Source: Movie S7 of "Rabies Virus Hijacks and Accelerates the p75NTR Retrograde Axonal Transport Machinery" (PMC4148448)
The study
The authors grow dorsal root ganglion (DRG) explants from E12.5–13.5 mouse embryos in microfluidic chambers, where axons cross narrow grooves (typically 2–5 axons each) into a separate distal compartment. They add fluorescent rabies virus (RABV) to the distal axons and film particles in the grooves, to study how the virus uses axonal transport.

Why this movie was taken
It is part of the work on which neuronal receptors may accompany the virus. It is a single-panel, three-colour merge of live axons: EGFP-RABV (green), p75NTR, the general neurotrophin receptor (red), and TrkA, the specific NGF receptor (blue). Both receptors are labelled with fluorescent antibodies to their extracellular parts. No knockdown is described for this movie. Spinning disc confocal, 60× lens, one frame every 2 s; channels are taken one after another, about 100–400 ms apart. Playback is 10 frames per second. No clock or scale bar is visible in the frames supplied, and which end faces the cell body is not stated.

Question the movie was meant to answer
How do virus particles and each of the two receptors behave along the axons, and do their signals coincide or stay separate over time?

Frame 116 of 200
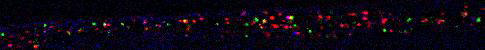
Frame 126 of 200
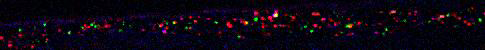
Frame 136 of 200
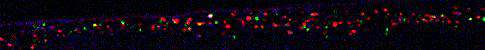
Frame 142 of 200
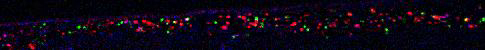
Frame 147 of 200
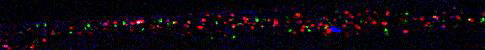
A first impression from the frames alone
Parked virus is displaced forward as receptor carriers pass, stays displaced, then returns to its original place. In the sheets a dim virus-like spot holds one place in frames 114–120. It lies about 1.5% of the visible bundle further forward by frame 126 and slightly further by 131. It stays there through about 147, then is back within error of its starting place by 154–162. The fixed close-up shows the same excursion. The first shift falls where a TrkA–p75NTR carrier crosses it (just after frame 120), and a large TrkA–p75NTR spot is beside it at 131. Notes 8 and 11 probably describe the two halves as separate events (a nudge, and a dim spot shifting backwards), without the return to origin. Inference: the virus may be elastically tethered, for example to membrane or cytoskeleton, and dragged by brief coupling to a moving carrier, with the coupling or a catch giving way later. That would make some encounters in these axons failed boardings rather than mere crossings. Alternatives: a loose particle outside the axon, a different virus arriving at the old site, or chance timing.

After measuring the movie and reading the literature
Rabies particle wanders back and forth in axon
One rabies virus particle does hop forward about 12 pixels and later return to within a pixel of where it had paused, but it then wanders past that spot in both directions, mostly with no receptor carrier touching it, so ordinary two-way motor transport fits better than an elastic tether pulled by a passing carrier, although a brief tug at the first hop is not excluded.

What could not be tested comes first. At one frame per 2 s, recoil, stiffness and exact lag are out of reach; motors, surface attachment and single axons were not probed. My automated search for round trips fails its positive control, missing the target, so it gives examples but no rate.

The excursion is real for one particle. Fits put it at x = 245.6 in frames 109-120, 238.3 in 123-127, 233.7 in 128-147 and 246.2 in 149-162, while neighbours barely moved. An intermediate position at 148 with matching brightness favours one particle returning.

The carrier link is thin. A bright TrkA-p75NTR carrier crosses at 121 and the virus moves 1.5 px then and 1.1 px next. Larger steps follow at 123, when that carrier is over 20 px ahead, and at 128, with none near. The magenta spot at 131 is in a higher lane and comes after the move. Over frames 110-196, 2 of 17 large steps had a bright carrier in contact, and neither return step did. Against this, the hop at 121 starts in the crossing frame, and 2 of 3 contact episodes after parking were followed by forward motion.

The tether fails on the longer record. The supposed origin is one pause among several: the spot later visits 250, 261, 241 and 248, then runs out to 222. The return spans two frames without slowing. Known elastic recoil of axonal endosomes is sub-micrometre after sub-second stalls. With assumed native pixels, this one is about 3 um at about 0.9 um/s, motor-like but inferred.

Similar journeys occur elsewhere. By eye, virus-only Movie S1 has a round trip from 259 to 273 to 260 px, with other spots passing early in it, and a smaller clear one; S6 has others. About 4 of 9 candidates viewed were tracker swaps. The paper reports that p75NTR-negative virus pauses more and goes backwards in over 17% of velocity events, and Figs 7H and 8F plot such tracks.

One hint survives. In S7, parked virus moved forward in 9 of 66 crossings against 5.9% expected (p = 0.003), with some hits being tracker errors. S8 is at most a weak trend and S9 shows more backward moves. Movie S9 already claims en-route pick-up by p75NTR.

So displacement and return are seen; cause is not shown. Ordinary two-way transport is the likeliest reading (about 72%), a brief tug is possible (about 15%), and a tether is unlikely (about 3%).

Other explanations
1. Brief pull or failed boarding without a tether, then independent motion: about 15%. For: onset at 121, another forward step at 169 under a saturated red carrier, S7 excess. Against: the virus moves 2.6 px while the carrier moves about 36; S8 shows 12.5% v 9.0% (p = 0.06) falling to no difference at stricter thresholds; S9 shows no forward excess and more backward moves (14.6% v 5.5%, p = 0.0007 at the strictest). Some S7 hits are tracker swaps or apparent image jumps near 90-91.
2. Elastic tether recoiling to its origin: about 3%. Against: displaced about 40 s, return not decelerating, later travel from 262 to 222. Tethered axonal endosomes recoil in near-multiples of 0.23 um after 0.8 s stalls. Stiffness and sub-second recoil cannot be tested at 2 s.
3. A different particle at the old site: about 6%. For: other virus spots pass at 107-109 and 143-147. Against: the 147-148-149 sequence of matching brightness.
4. Loose particle outside the axon: about 3%; later directed run. No acid wash, so untested directly.
5. Drift: about 1%; neighbours did not move.

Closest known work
Nearest: PMC4148448 (opened), same system: wandering RABV-only tracks and p75NTR-linked start and stop. Differs: no displacement-and-return near a carrier. What is left as new is one coincidence (frame 121) and an S7-only excess. PMC4674899 (opened): axonal endosomes on a laser-induced elastic tether, pulled by dynein and recoiling; sub-micrometre, no passing carrier. PMC10662051 (opened): dynein and kinesin-3 on one vesicle give runs, pauses and reversals; in vitro. PMC6070286 (opened at passages): RABV velocities in axons in both directions; no carrier encounters in the passages read. PMC6823667 (opened at passages): review of crowding, stationary cargo and reversals; cites Che 2016 (PMC4695265, not openable), by title the mirror case, cargos slowing when crossing stationary organelles. PMC7873188 (abstract only): pauses at microtubule ends.

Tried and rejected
Drift and repeated frames rejected. Elastic return rejected on time course and later travel. Unique origin rejected: also within 1.5 px of 246.2 at 184 and 186 (and 103-106, identity uncertain). General contact effect: random times, within-track shuffles, three thresholds in three movies; positive in S7 only; axons not treated as units, no multiple-test correction. Round-trip search: my earlier claim of equal round trips in every movie was too wide. A first search counted 5, 7, 4, 6 and 3 in S7, S1, S6, S8 and S9. The repeat, requiring closer lanes and excluding more of the overlay area, counted 6, 6, 3, 8 and 1, of which >=11 px 1, 1, 0, 3 and 0; it missed the target, and of 9 viewed about 5 looked like one spot and 4 like swaps. Five searches on collisions, tethers, hitchhiking and return to site and two on rabies transport found no paper on virus nudged by passing carriers. Not possible here: sub-second recoil, acid wash, single-axon grooves, raw channels.

